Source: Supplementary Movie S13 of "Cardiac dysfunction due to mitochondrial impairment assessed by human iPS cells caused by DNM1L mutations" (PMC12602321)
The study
The authors made human induced pluripotent stem cells from two children carrying de novo missense mutations in DNM1L, which encodes the mitochondrial fission protein Drp1, and from a healthy control. They differentiated them into cardiomyocytes and examined their mitochondria, calcium handling and beating.

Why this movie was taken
It is one of 15 movies of beating cardiomyocyte cultures, from the control and patient lines, before and after isoproterenol (0.03, 0.1, 0.3 and 1.0 µM, 5 min each), a drug used to induce tachycardia. The movie has no individual label. If the set runs line by line, this would be patient 2 at 0.1 µM; if it runs dose by dose, it would be the control at 1.0 µM. Line and dose are therefore unsure. Single panel, label-free phase contrast in grey, no fluorescent marker. Recorded with an SI8000 live imaging system, 4× objective, 150 frames/s, for 10 s per condition; the playback rate of this file is not stated. Scale bar 200 µm.

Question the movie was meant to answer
How do the cells beat in this condition, that is, how often, and how fast do they contract and relax?

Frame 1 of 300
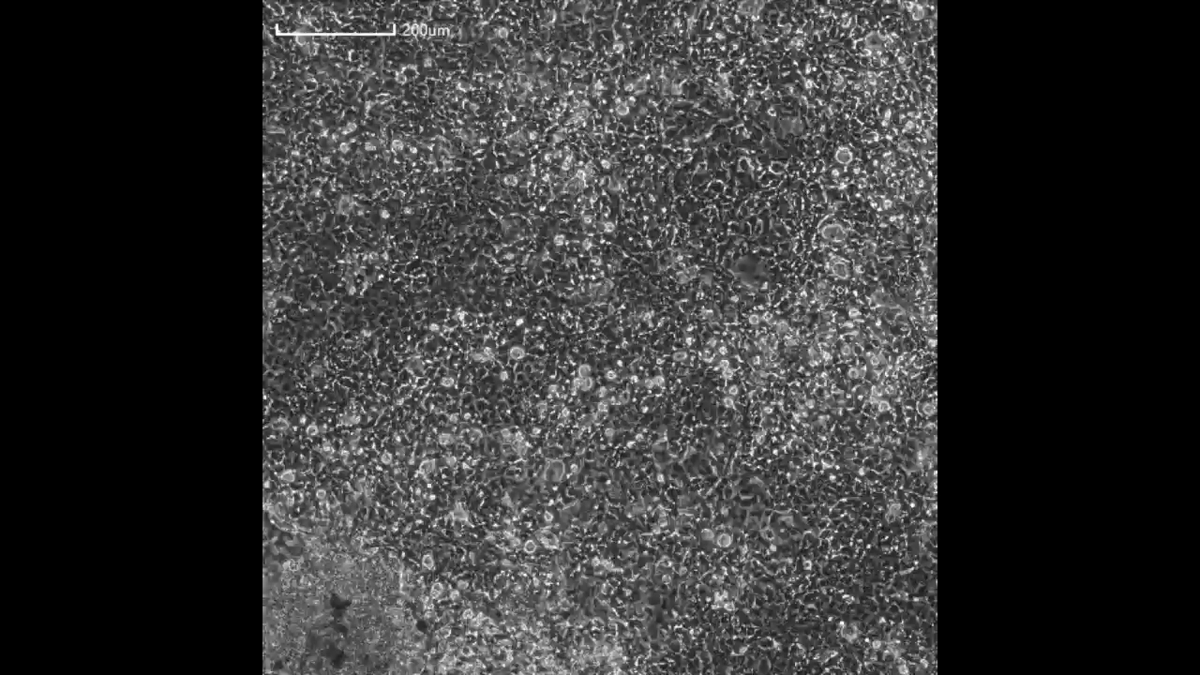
The culture is a confluent sheet of human iPSC-derived cardiomyocytes, packed closely enough to contract as one tissue. Phase contrast picks out their borders and granular contents as a dense bright mesh, while the refractile round bodies scattered on top are probably dead or loosely attached cells. One smoother, finely grained patch at the edge of the sheet may be a thicker aggregate or non-muscle cells; its motion could help decide.

In such sheets, spontaneously active cells fire action potentials that spread through gap junctions. Calcium enters through L-type channels, triggers release from the sarcoplasmic reticulum and drives the sarcomeres to shorten; SERCA and the sodium-calcium exchanger then clear it, allowing relaxation. Mitochondria supply the ATP for both crossbridges and pumps, so faulty Drp1-dependent fission could impair either phase. Isoproterenol, through β-adrenergic receptors, cAMP and PKA, normally quickens pacing, strengthens calcium release and speeds relaxation, raising energy demand. The recording tests how the sheet beats under such a load, although its line and dose are uncertain.

The sheet is intact, with no broad gaps to interrupt conduction. A single frame cannot show whether it is resting or shortened, so this serves only as the reference position for later displacement.

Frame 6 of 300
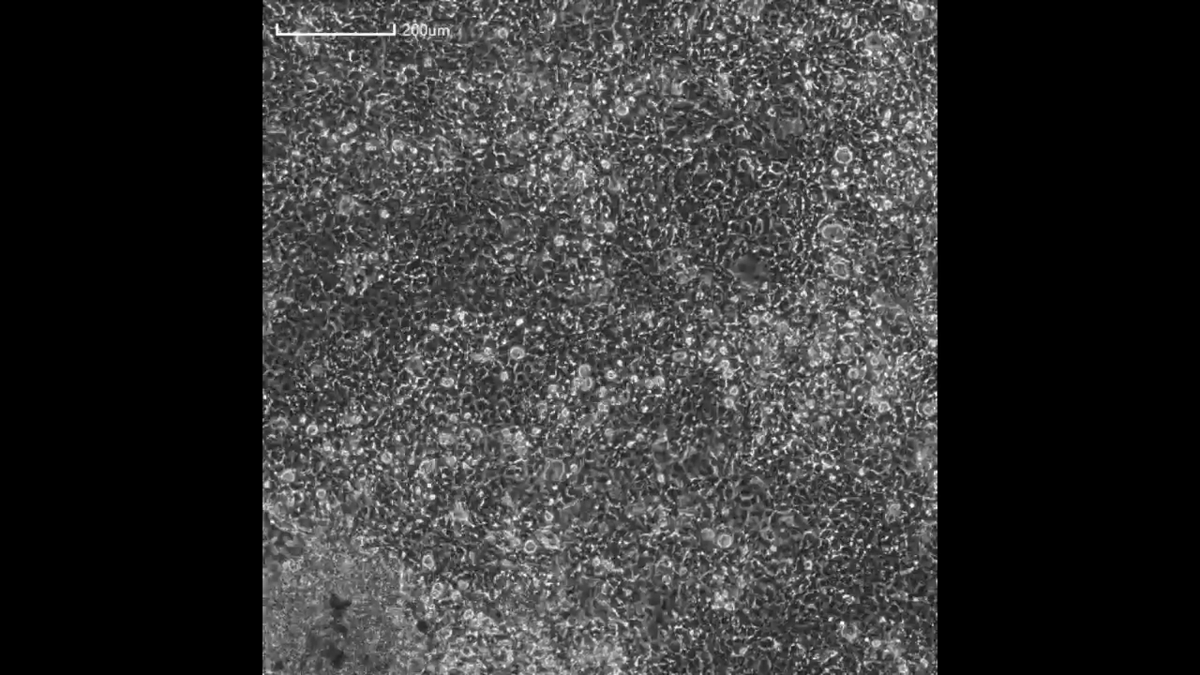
The sheet contracts within this short interval. It rests in frames 1 and 2, then cell borders across nearly the whole field shift at frames 3–4 by about 0.8 µm on average and about 1.5 µm in the most mobile regions. They are still displaced at frame 6, so these cells are in systole, not diastole.

This is what a coupled sheet should do when an action potential crosses it: calcium entry triggers release from the sarcoplasmic reticulum, crossbridges attach and neighbours pull together. In other iPSC-derived sheets, excitation travels at about 0.2 m/s [PMC7511828], which would cross this 1.1 mm field in about 6 ms. Shortening should therefore look simultaneous here, and it does. Calcium and voltage are not visible, so those steps are inferred.

The rise takes one or two frames, about 33–67 ms if the 300 frames span the 10 s recording. The displacement is small because neighbours pull against one another and the sheet is held by the dish, so the round bodies on top barely seem to move by eye.

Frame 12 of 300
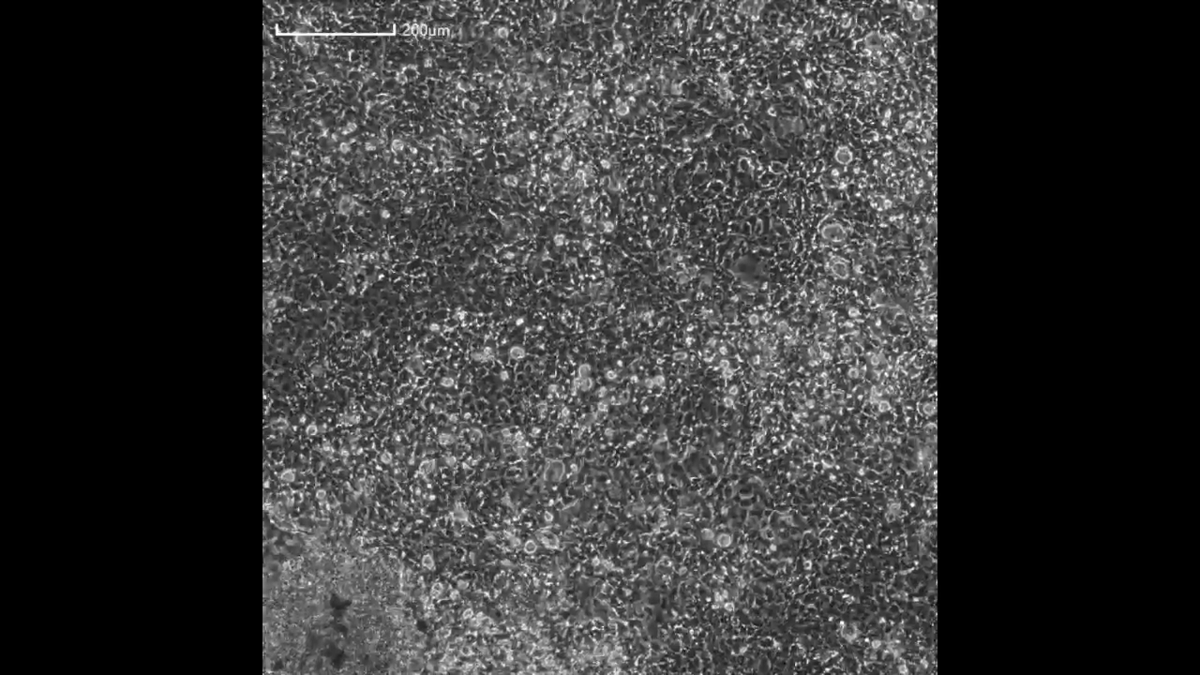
The sheet finishes its first visible beat and relaxes. The cells stay displaced until about frame 10, then return to within roughly 0.25 µm of rest by frame 12. Presumably SERCA and the sodium-calcium exchanger are clearing calcium and crossbridges are detaching, although only the mechanical result is visible.

The return is not a simple reversal of the pull. In many places cells first drawn one way swing past their resting position to the other side before settling. That suggests neighbouring regions contract or relax at slightly different times, so those still tense stretch those that have let go. The elongated borders that sharpen during this interval probably belong to this phase, as cells change height and tension while relaxing, though compression may add to it.

The shortened phase lasts about 8 frames, or 270 ms at 30 frames per second, and contraction is quicker than relaxation. That is a plausible twitch for iPSC-derived cardiomyocytes.

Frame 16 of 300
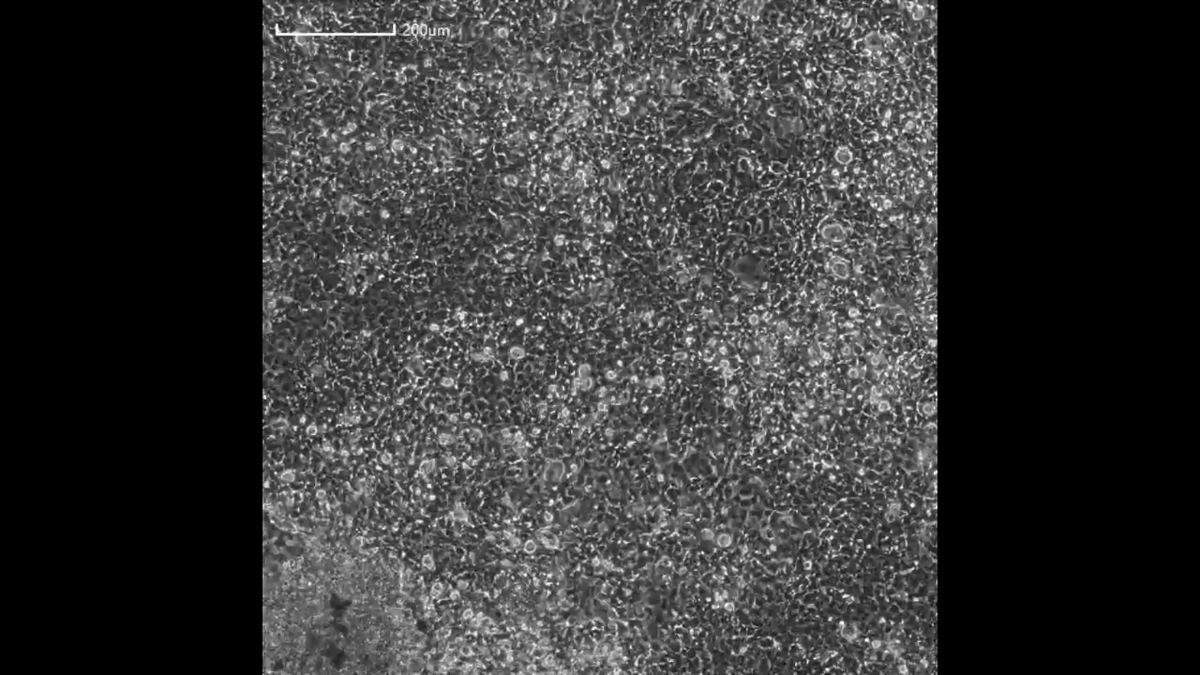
The sheet has returned to rest. The remaining displacement falls to the level of the resting frames by about frame 16, and neither pull nor recoil is left. The cells are now in diastole, with cytosolic calcium presumably low, few crossbridges attached and pacemaker currents carrying the membrane back toward threshold.

Relaxation ends with a slow tail. Most of the recoil was over by frame 12, but the last fraction of a micrometre takes three or four more frames. In other sheets of this type relaxation also has a fast and a slow phase, ascribed mainly to SERCA and to sodium-calcium exchange respectively [PMC7511828]. The same may apply here, although elastic recoil of the sheet and compression could also produce a tail.

The whole twitch, from first movement to near rest, took about 10–12 frames, or 330–400 ms if 300 frames span 10 s. One beat gives no rate; the length of this pause will set it.

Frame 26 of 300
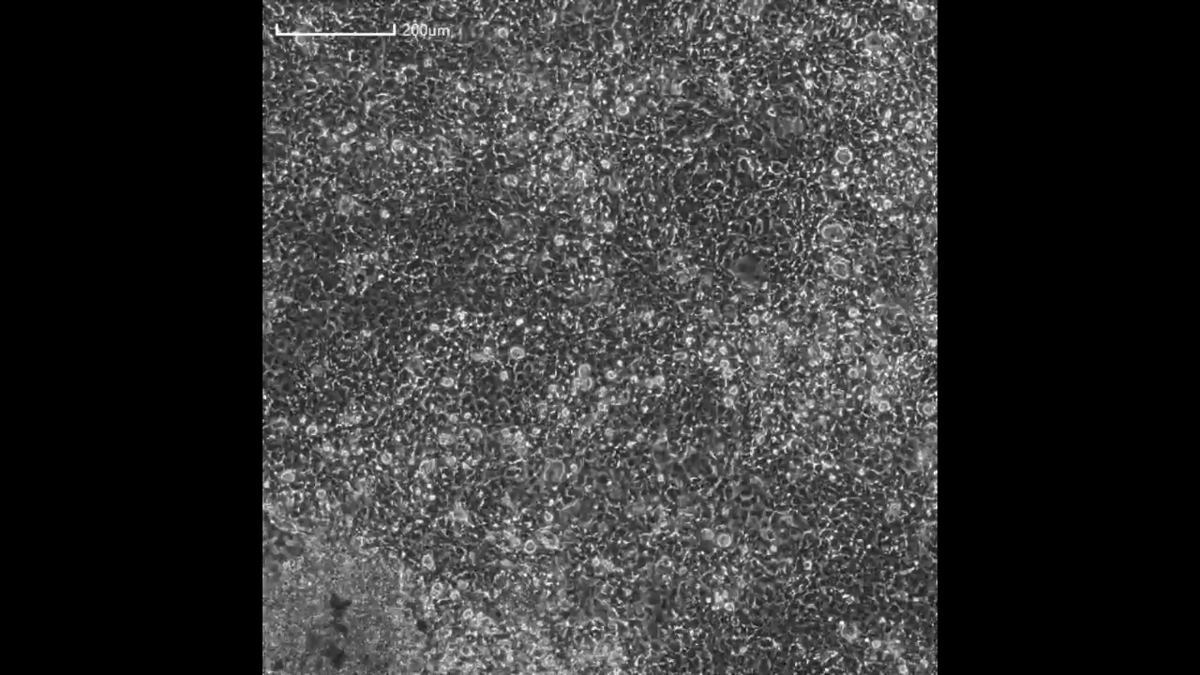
The sheet stays in diastole until about frame 24, and then its next beat appears to begin. No displacement builds up over frames 17–24, so the muscle is fully relaxed and waiting for its pacemaker cells to reach threshold. At frames 25–26 borders in a few regions change abruptly and the sheet starts to shift, weakly, in a pattern resembling the contraction seen before.

If this is a second contraction, it starts 22 frames after the first, about 0.73 s at 30 frames per second, or roughly 82 beats per minute. That would be a moderate to brisk rhythm for spontaneously active iPSC-derived cardiomyocytes and is compatible with β-adrenergic drive, but one interval does not establish it.

The movement is much fainter than the first contraction. The picture is also at its least detailed here, so a twitch of normal size could be smoothed away, and a weak beat cannot be inferred.

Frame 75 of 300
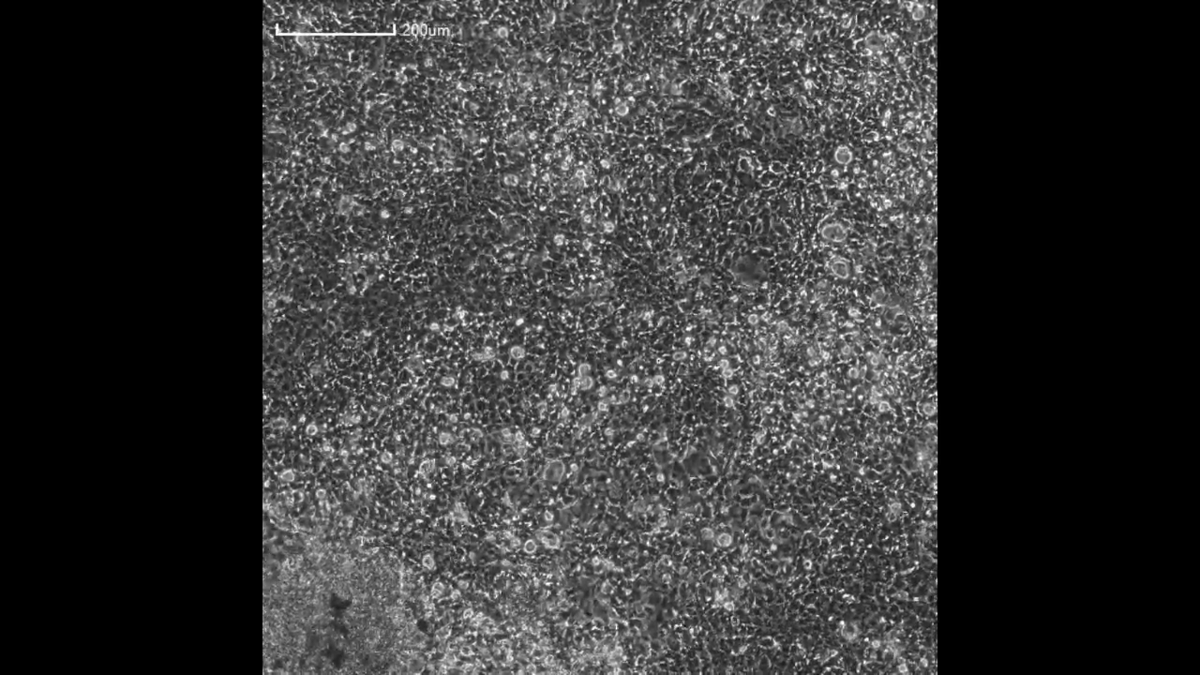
The sheet beats regularly through this stretch. It completes the faint beat that began near frame 25, contracts again at frame 47 and again at frame 69, and is just entering relaxation at frame 75. Each start follows the last by 22 frames, about 0.73 s at 30 frames per second, or 82 beats per minute. Keeping every recorded frame would imply about 410 per minute, implausible for these cells, so the file almost certainly spans the full 10 s.

The beats at 47 and 69 displace the tissue by about 0.8 µm on average, as the first did, and nearly every region moves. The whole field therefore acts as one coupled tissue, presumably entrained by a single pacemaker source through gap junctions.

The faint beat, greatest near frame 32, follows the same spatial pattern on schedule, so the pacemaker did not miss. Its small size is more likely lost picture detail than a weaker calcium release. Between beats the cells relax and rest, so there is no sustained contracture.

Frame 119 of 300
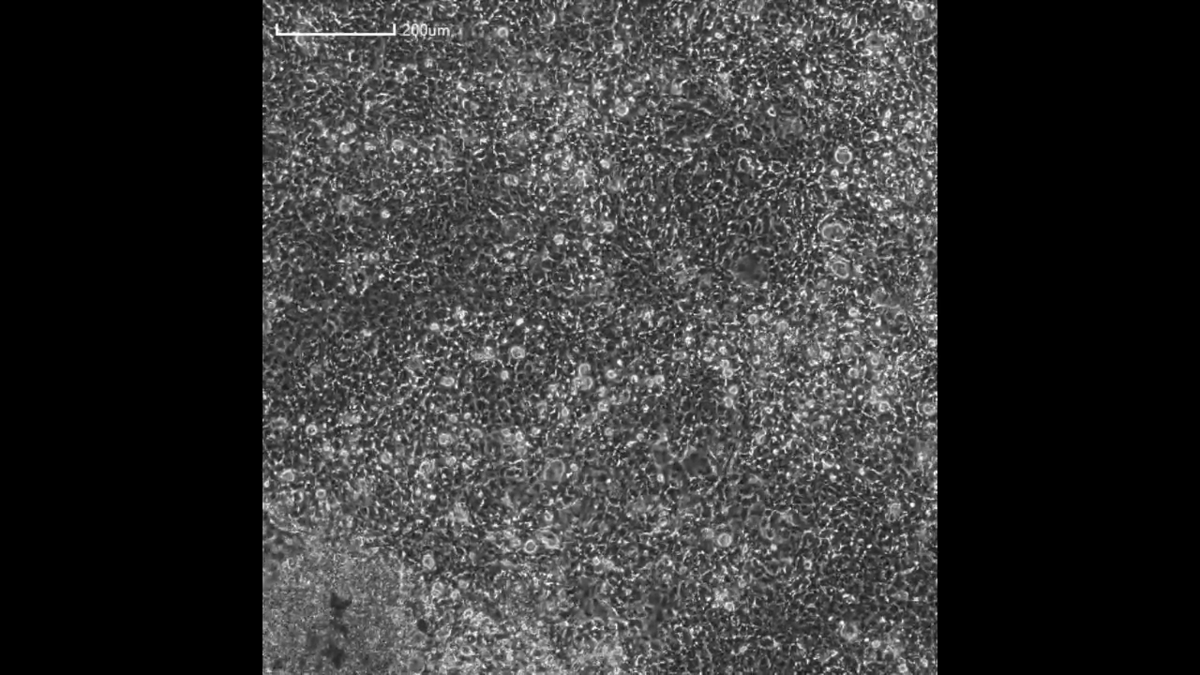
The sheet keeps its rhythm. It finishes relaxing from the previous beat by about frame 80, then contracts at frames 91 and 113, 22 frames apart. At frame 119 it is late in the second of these beats, about to let go. At 30 frames per second the rate stays at 82 beats per minute, with no sign of a skipped or early beat.

Each contraction is abrupt, reaching about 0.8 µm of average displacement within one or two frames, while the return is spread over three or four frames plus a small tail. During the 8 frames or so of shortening, the direction of pull turns: many cells move one way first and then to the opposite side of their resting position. Regions of the sheet therefore do not shorten and relax in step, and those still contracting appear to stretch those that have relaxed.

Such a tug between neighbours keeps net displacement small even if individual cells shorten well. Uneven maturity, calcium removal or attachment could each cause it, and phase contrast cannot separate these.

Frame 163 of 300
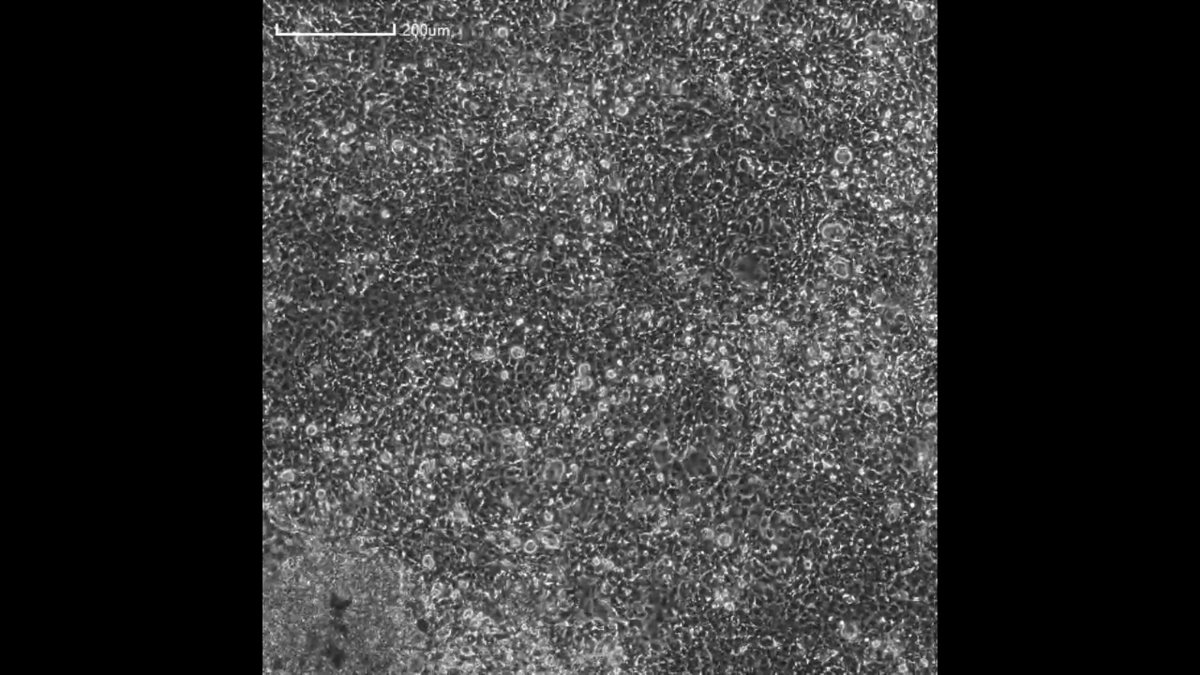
The sheet relaxes by about frame 123 and then beats twice more, at frames 135 and 157, reaching the start of relaxation again at frame 163. The spacing is once more 22 frames, about 0.73 s at 30 frames per second, so the pacemaker driving this tissue is very steady. Successive beats displace the cells along almost identical paths, as expected if excitation enters from the same source and meets the same mechanical load each time.

The smooth, finely grained patch at the edge of the sheet takes part. Its outer portion shifts about 1.6 µm one way at the start of each beat and about as far the other way before relaxing, beginning in the same frame as the surrounding muscle. Deeper in, the movement falls below about half a micrometre. The patch is therefore mechanically joined to the sheet, but its motion alone does not show whether its cells contract or are dragged.

Between beats the tissue rests for about 10–12 frames, roughly 0.3–0.4 s. Relaxation is thus essentially complete before each new contraction.

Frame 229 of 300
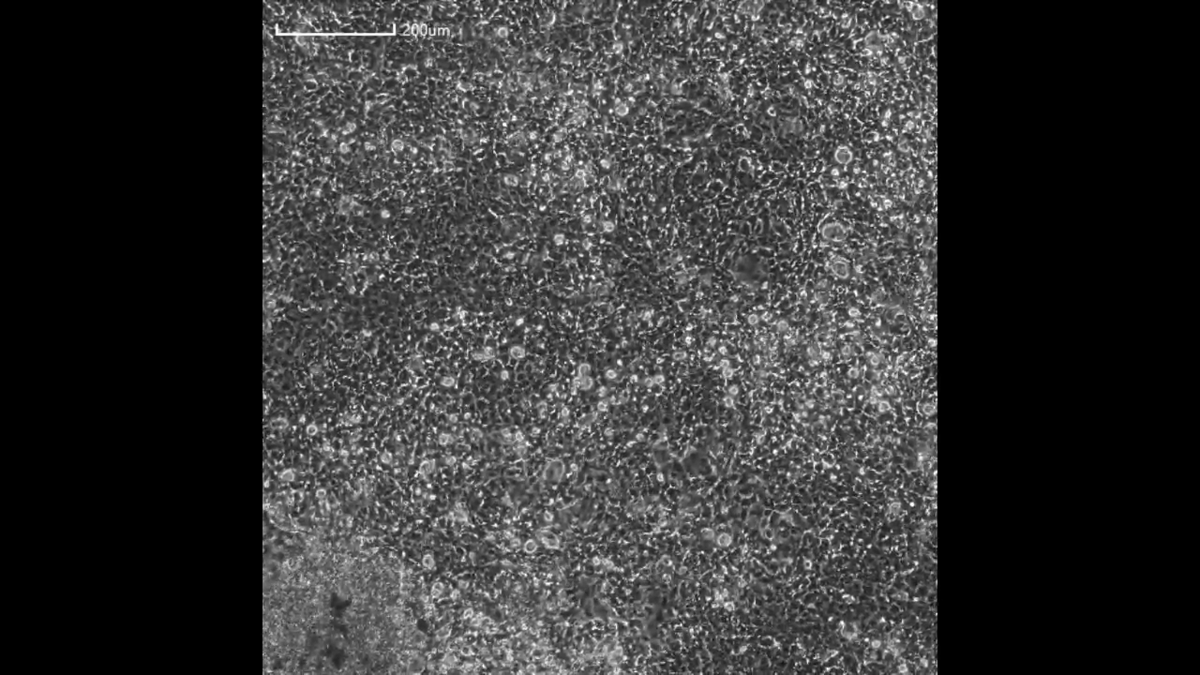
The sheet completes three more beats, starting at frames 179, 201 and 223, and at frame 229 is late in the third, about to relax. The interval remains 22 frames, about 0.73 s at 30 frames per second. Average displacement stays near 0.7–0.8 µm, so there is neither fatigue nor progressive strengthening across these seconds.

That stability means ATP supply and calcium cycling keep pace with about 82 contractions a minute over this short time. It does not show that they are normal: small but steady twitches could coexist with reduced energetic reserve, and a Drp1 defect might appear only as lower force or slower relaxation.

Almost every region moves within the same frame of each onset. At the conduction speed reported for similar sheets, about 0.2 m/s [PMC7511828], the wave would cross this field in some 6 ms, less than one frame here, so its origin and direction cannot be read. The muscle draws back to the same resting layout after each beat and sheds no cells.

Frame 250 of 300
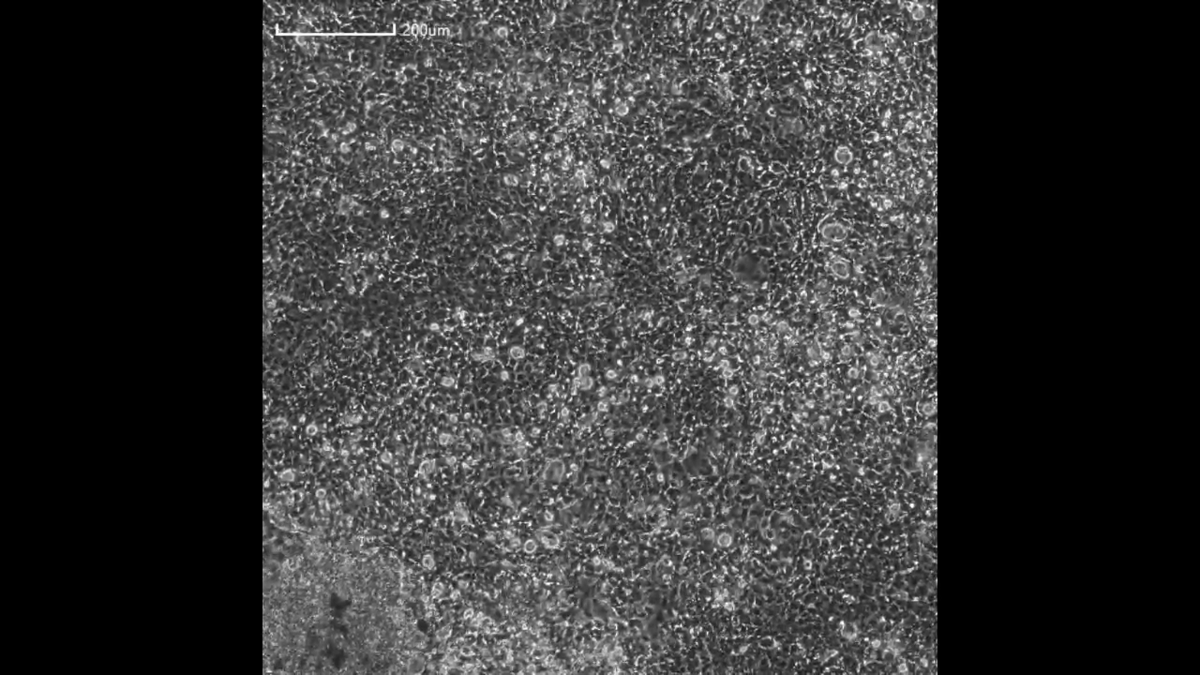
The sheet relaxes, rests and contracts again within this interval. Recoil from the previous beat is nearly complete by frame 233, the cells then hold still until frame 244, and a new contraction begins at frame 245. At frame 250 they are still displaced, late in the shortened phase. This beat also starts 22 frames after the last.

The quiet part lasts about 11 frames, roughly 0.37 s at 30 frames per second. This is the diastolic pause, in which pacemaker currents bring the leading cells back to threshold. Its constant length from beat to beat points to a single dominant pacemaker region rather than several competing ones.

Over frames 245–250 the cells do not simply hold one shortened position. Their direction of displacement turns gradually, so different parts of the sheet are gaining and losing tension at slightly different times. Uneven relaxation of this kind would spread out the recoil of the sheet as a whole.

